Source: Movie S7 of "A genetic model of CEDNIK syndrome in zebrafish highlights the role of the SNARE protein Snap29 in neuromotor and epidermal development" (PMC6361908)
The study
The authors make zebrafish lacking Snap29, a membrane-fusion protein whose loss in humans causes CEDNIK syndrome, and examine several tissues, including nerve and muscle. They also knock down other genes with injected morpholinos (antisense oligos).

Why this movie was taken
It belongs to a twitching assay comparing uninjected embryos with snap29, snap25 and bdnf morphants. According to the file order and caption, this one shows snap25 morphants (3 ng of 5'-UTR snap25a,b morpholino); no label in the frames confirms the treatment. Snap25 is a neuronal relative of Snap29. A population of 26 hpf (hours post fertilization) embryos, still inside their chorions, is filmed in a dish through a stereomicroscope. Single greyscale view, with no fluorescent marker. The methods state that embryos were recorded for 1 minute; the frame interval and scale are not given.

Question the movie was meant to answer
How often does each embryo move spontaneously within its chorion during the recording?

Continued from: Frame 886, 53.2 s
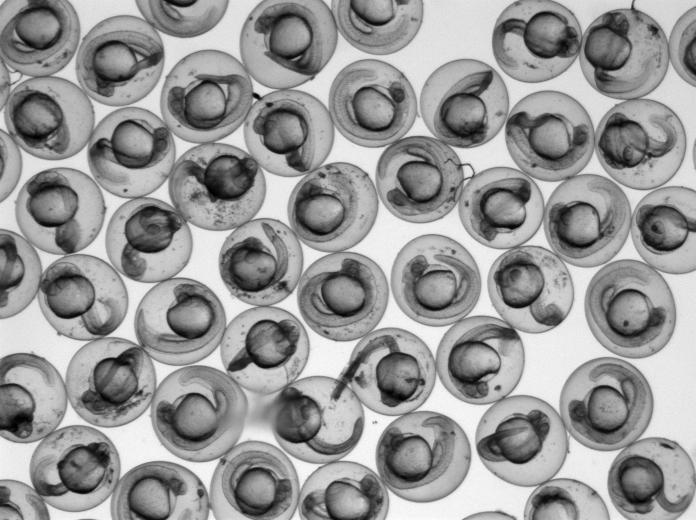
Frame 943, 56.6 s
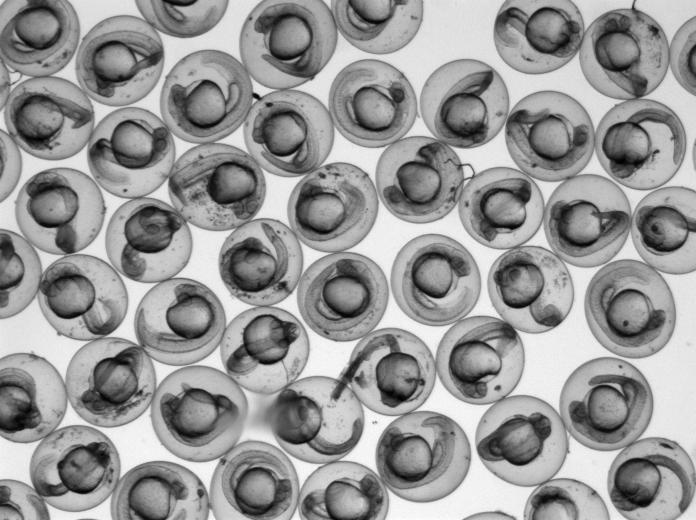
Spinal circuits fire bouts of unequal length, and the right-hand animals show the range. The upper-right long-tailed embryo changes posture in every view until its tail lies extended at 56.0 s, then holds it to 56.6 s. Its motor neurons probably fired repeatedly for several seconds before falling silent, so the release machinery sustained that drive. A neighbour just below coils at 53.7 s, folds its tail by 54.9 s and then rests, fitting one brief bout and a roll.

A right-of-centre embryo coils at 53.7 s, flips by 54.9 s, pauses through 55.4 s, and rolls again at 56.0 s before opening its tail by 56.6 s, suggesting two bouts. A lower-right embryo coils at 54.3 s and nearly regains its starting curve by 56.6 s.

Two embryos that rested until 56.0 s, one above centre and one left of the blur, move only at 56.6 s. Quiet animals remain among them, including the one with the trapped-looking tail, so independent timing persists.

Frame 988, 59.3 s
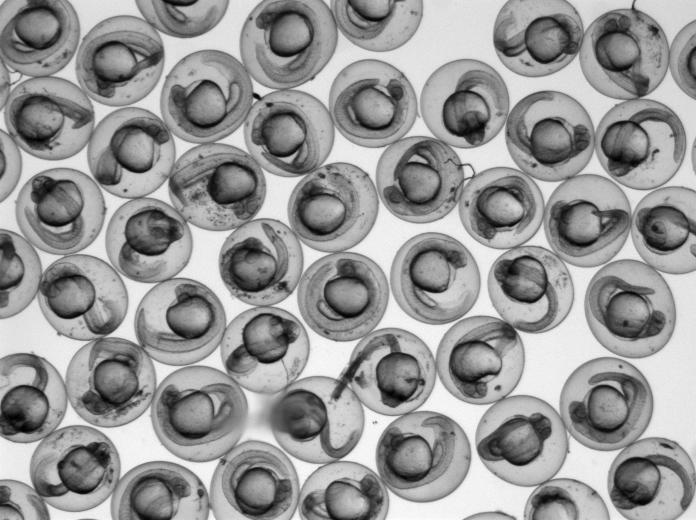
Spinal circuits in about twenty embryos fire as the minute-long recording nears its end, and their onsets remain staggered. An embryo above centre folds its tail over the yolk at 57.1 s and settles by 58.4 s. A particle-surrounded animal below it coils at about 57.4 s, roughly a second after an earlier coil, and has nearly its old posture back by 58.4 s, so its muscle relaxed between two short bursts. Another animal right of centre rolls at 57.5 s, pulls its tail in by 57.9 s and reopens it by 58.4 s, so its drive may include a second burst.

Others end long rests: one flips by about 58.5 s, a right-side embryo coils by 58.9 s, and two more roll only at 59.3 s. The embryo with the trapped-looking tail stays still.

Over the minute, transmitter release plainly supports repeated, whole-body contractions, in every embryo that could be followed. Nothing here resembles the near loss of movement reported after snap25 knockdown in another study (PMC3581580), so residual Snap25 remains a likely explanation.

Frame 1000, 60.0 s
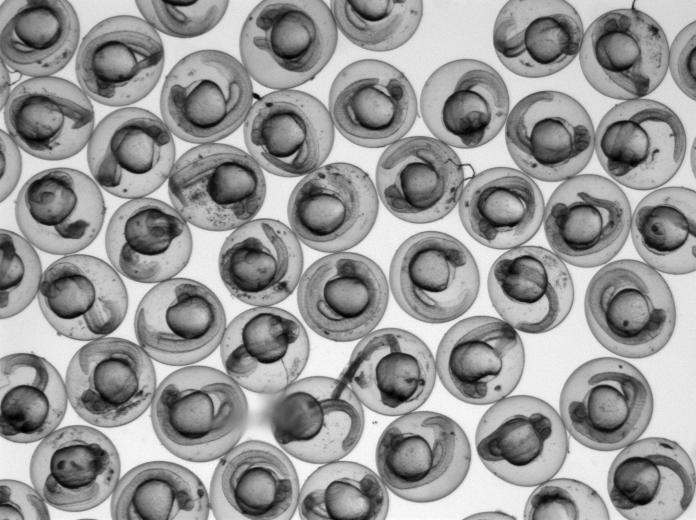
Spinal circuits in about thirteen embryos drive the trunk in the last 0.7 s, so the recording ends with motor output still strong. The embryo beneath the blur swings its tail over by 59.5 s, pulls it against the yolk by 59.8 s and has it open again at 60.0 s, consistent with one burst and fast recoil. A particle-surrounded left-side embryo rolls at 59.5 s and nearly regains its posture by 59.9 s.

Onsets still differ: an upper embryo rolls by 59.8 s, while a left-side animal and another above centre hold still until then and move only by 60.0 s. The embryo with the trapped-looking tail stays quiet.

If these are snap25 morphants, the knockdown has not silenced release onto muscle. Over the minute each fully visible embryo makes three to twelve bouts, averaging about six, against about four and a half in the study's uninjected embryos for the same comparison, though a second uninjected set makes about eight. Frequency is therefore not lowered and may be raised. The frequent movement could reflect residual Snap25, reduced inhibition, or a difference in batch or stage.

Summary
Spinal circuits in these embryos drive brief trunk contractions throughout the minute, against a chorion that confines the body. In zebrafish generally, spinal interneurons and motor neurons generate this rhythm, and acetylcholine released at the neuromuscular junction makes the muscle contract. A typical bout lasts about 1.2 s and is followed by several seconds of rest. Some coils end with the trunk back in its earlier posture within about a second (14.6-15.4 s), fitting a short burst and passive recoil. Others roll the body into a new pose, probably by pushing on the chorion. Some circuits re-fire at once: one embryo coils at 11.1, 12.0 and 12.8 s, and others keep moving for about six seconds (15.2-21.2 and 49.6-55.9 s). About six or seven of 46 embryos are moving at any moment, without sustained fatigue or arrest. The rises and lulls are no larger than expected from independently timed embryos, and neighbours do not start together more often than chance, so independent pacemakers explain the timing without a shared stimulus.

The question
The movie answers this well. Every tracked embryo moves at least twice. The 39 lying mostly or wholly in view average 6.3 bouts in the minute (median 6, range 3 to 12); the embryo beneath the blur makes nine and the one with the trapped tail four. Counted the same way, the uninjected embryos of Movie S9, filmed for this comparison, average 4.4 (range 2 to 9), but a second uninjected set, Movie S3, averages 8.1. The presumed snap25 morphants are therefore not quieter; they exceed their closest control yet fall inside the spread between uninjected sets. This contrasts with another study, where snap25 morpholinos strongly reduced twitching at 24 hpf (PMC3581580). Dose, stage and batch are uncontrolled here, and the treatment itself is unconfirmed.

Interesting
First, bouts are longer than in either uninjected set: median 1.2 s against 0.96 s, with 15% lasting over 2 s against 2-4%. Double coils are normal after 24 hpf, and blocking glycine synapses produces triple or quadruple coils (PMC8492062), so weakened inhibition is possible. The difference in duration is clear, the cause is a guess. Motor neuron recordings, glycine-receptor block in both groups and rescue with morpholino-resistant snap25 mRNA would test it.

Second, one embryo's tail protrudes across its chorion edge. It bends its trunk four times (from 10.4, 28.3, 40.3 and 50.9 s), and each time the body springs back while the tail's far end stays fixed. A tethered embryo can thus twitch within the normal range, though the tether may hide small tail flicks. I am fairly sure; freeing it and recounting would test this.

Third, counts differ fourfold between embryos in the same dish, and bouts are more than 30 s apart in a few. Uneven morpholino dose or stage could explain this, but uninjected embryos vary about as much, so normal pausing may suffice. Longer recordings with single-embryo Snap25 measurements would separate these.

